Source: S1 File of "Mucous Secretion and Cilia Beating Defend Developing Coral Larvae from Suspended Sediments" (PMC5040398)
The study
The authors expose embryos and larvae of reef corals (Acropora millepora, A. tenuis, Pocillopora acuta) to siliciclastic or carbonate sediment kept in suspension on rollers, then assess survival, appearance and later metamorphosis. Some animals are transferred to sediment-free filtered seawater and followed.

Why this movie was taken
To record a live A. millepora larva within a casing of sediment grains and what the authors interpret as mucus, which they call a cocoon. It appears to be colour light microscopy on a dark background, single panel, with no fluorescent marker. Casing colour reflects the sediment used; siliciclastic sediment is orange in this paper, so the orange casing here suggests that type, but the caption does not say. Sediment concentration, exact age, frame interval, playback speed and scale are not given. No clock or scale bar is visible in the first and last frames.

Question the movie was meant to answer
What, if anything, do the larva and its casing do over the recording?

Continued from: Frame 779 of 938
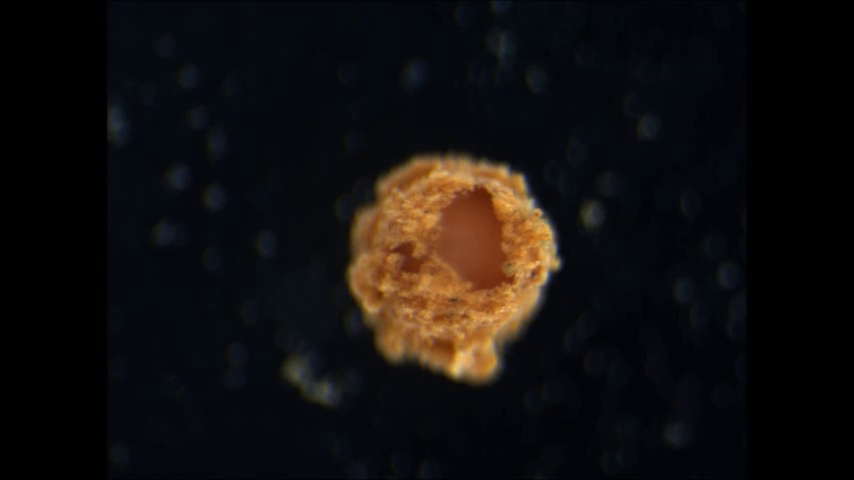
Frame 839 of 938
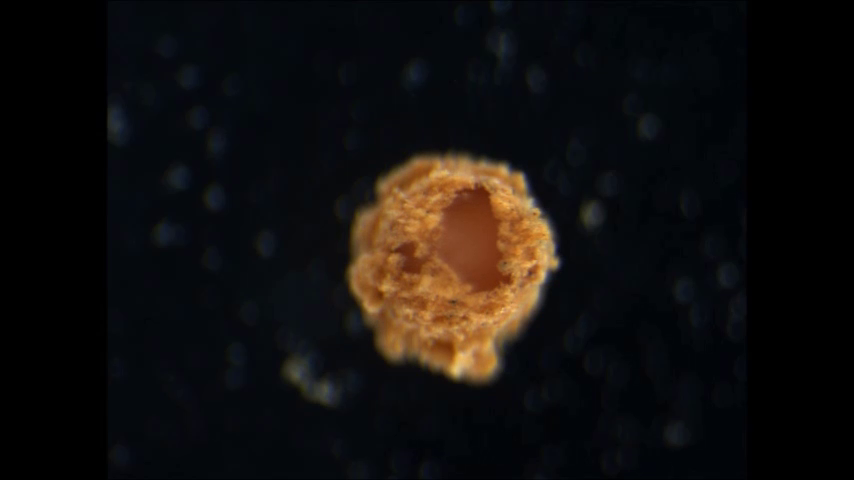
The larva picks up speed again, and the fourth widening reverses as its long diameter leaves the side wall. The side rim away from the smaller gap moves gradually inward and carries its grains and a sliver of the outer edge with it. The upper part of that rim lags, reaching its outermost position partway through the interval. The lower rim draws back along the bridge and lengthens the strip of exposed ectoderm, while the projecting clump stays fixed.

The broad pale patch reaches the bridge-side rim, the same place it came to around frame 371, one turn before. That turn took about 450 frames, compared with about 340 for the first, so the spacing of the wall movements changes because the rotation changes speed. Skin and wall have kept the same relation throughout: two bulges for each turn of the body. The linked grains yield and recover without shedding, the bridge holds, and the larva does not protrude.

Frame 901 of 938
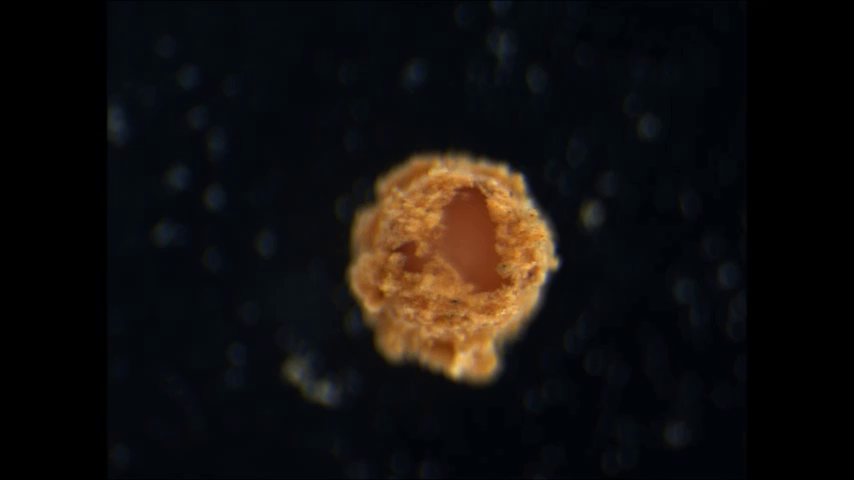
The larva continues to turn, and the narrow state of the casing sweeps up the side wall. The lower corner of the rim away from the smaller gap reaches its innermost position first and begins to move out again. The middle follows, and the upper part is still creeping inward at the end of the interval, while the top of the opening becomes rounder. The lower rim has passed its most withdrawn position and creeps back over the body. The outer outline and projecting clump hold, so the linked grains bend in sequence as a sheet riding over the oval body.

The broad pale patch passes beneath the bridge-side rim, leaving the skin more uniform, just as it did one turn earlier around frames 391 to 411. This narrow phase comes later after the previous one than in earlier cycles, which reflects the recent slowing of the rotation rather than irregular bouts of contraction. The bridge holds, and the larva does not protrude.

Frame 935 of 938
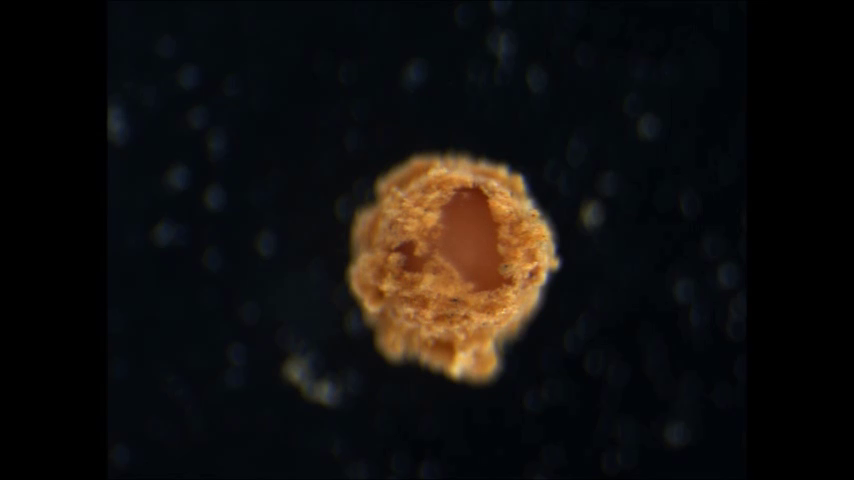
The larva ends the recording still turning inside its casing, and a fifth widening has begun. The middle and lower parts of the side rim away from the smaller gap move outward by about a third of their usual swing, and the lower rim creeps up over the body, while the upper part of the side rim has only just started to follow. A faint pale mark low on the ectoderm again lies near the lower rim, ready to run the same course as before.

Over the whole movie the larva has made a little more than two turns in one direction, within a shell that did not turn with it. This favours a live, probably ciliated drive and a slippery gap between ectoderm and casing. The grains bent and recovered with each pass without visibly detaching, as an elastic, probably mucus-bound sheet would, although neither mucus nor cilia were seen directly. The bridge is intact and the body never protruded: the larva did not emerge during this recording, which cannot show whether it could do so later.

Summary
A coral planula normally swims and rotates by beating ectodermal cilia (PMC13245902), and its epidermis contains mucus-secreting gland cells (PMC12225738). Here the larva stays inside a thick shell of sediment grains, probably bound by mucus, and turns slowly within it. Faint pale marks on the exposed ectoderm run from the lower rim to the side wall, then past the upper rim to the bridge, and the same pattern returns about once every 340 to 460 frames. The larva makes a little more than two turns, always in the same direction and about an axis pointing roughly toward us. The shell as a whole does not turn. Instead its wall bends in and out by a few per cent of the casing's width, twice per turn, with facing walls moving together and the bulge travelling round the opening. A body with an oval outline, acting like a two-lobed cam, explains this. The main opening is widest near frames 127, 319, 513 and 735 to 775, and narrowest near 37, 215, 415, 621 and 880. The turning slows markedly near 730 to 790 and then recovers. No grains visibly detach, the bridge between the gaps survives, and the larva does not emerge. Real-time rates are unknown.

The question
The movie answers this well. The larva rotates inside its casing while the casing stays in place, coherent and flexing. The ectoderm at frame 11 matches that at 351, frame 161 matches 557, and frame 411 matches 865, while at half a turn the match is lost. Between matches the wall bulge advances by almost exactly one turn even though the speed changes. Outside water movement or settling of the shell would not carry the skin round and bring it back in step with the wall, and nearby particles do not drift. Contraction alone is also unlikely, although it could contribute. The movie cannot identify mucus, resolve cilia, say which body axis the larva turns about, or tell whether it could escape later or whether the casing protects or harms it.

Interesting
1. The wall bulges twice for each turn of the skin. I am confident of this locking and of the rotation, and fairly sure that an oval body outline causes it. The paper's other movie shows a free larva that is pear-shaped in side view, so a larva turning about a short axis would also give two bulges. Optical sections through a living cased larva would show which axis it turns about.

2. The turning is not steady: the first turn takes about 340 to 350 frames and the later one about 450, with the slowest stretch while the wall is widely stretched. Weaker ciliary beating or more friction could cause this. Planulae of this species arrest their cilia and contract when light dims (PMC13245902), so the lighting should be controlled. High-speed imaging of cilia, with particles in the gap as flow markers, comparing larvae with inhibited cilia and dead larvae in casings, would separate these.

3. The ectoderm slips past the shell for two turns and stays almost free of grains, while the grains cling to each other and recoil after each bulge. The binding material may therefore stick to grains but not to the epithelium, with a fluid layer kept open by cilia. I am confident of the slip and the recoil; the mechanism is a guess. Lectin staining, and indenting emptied casings before and after mucus-digesting treatment, would test it. Following larvae for longer in clean seawater would show whether rotation eventually frees them.

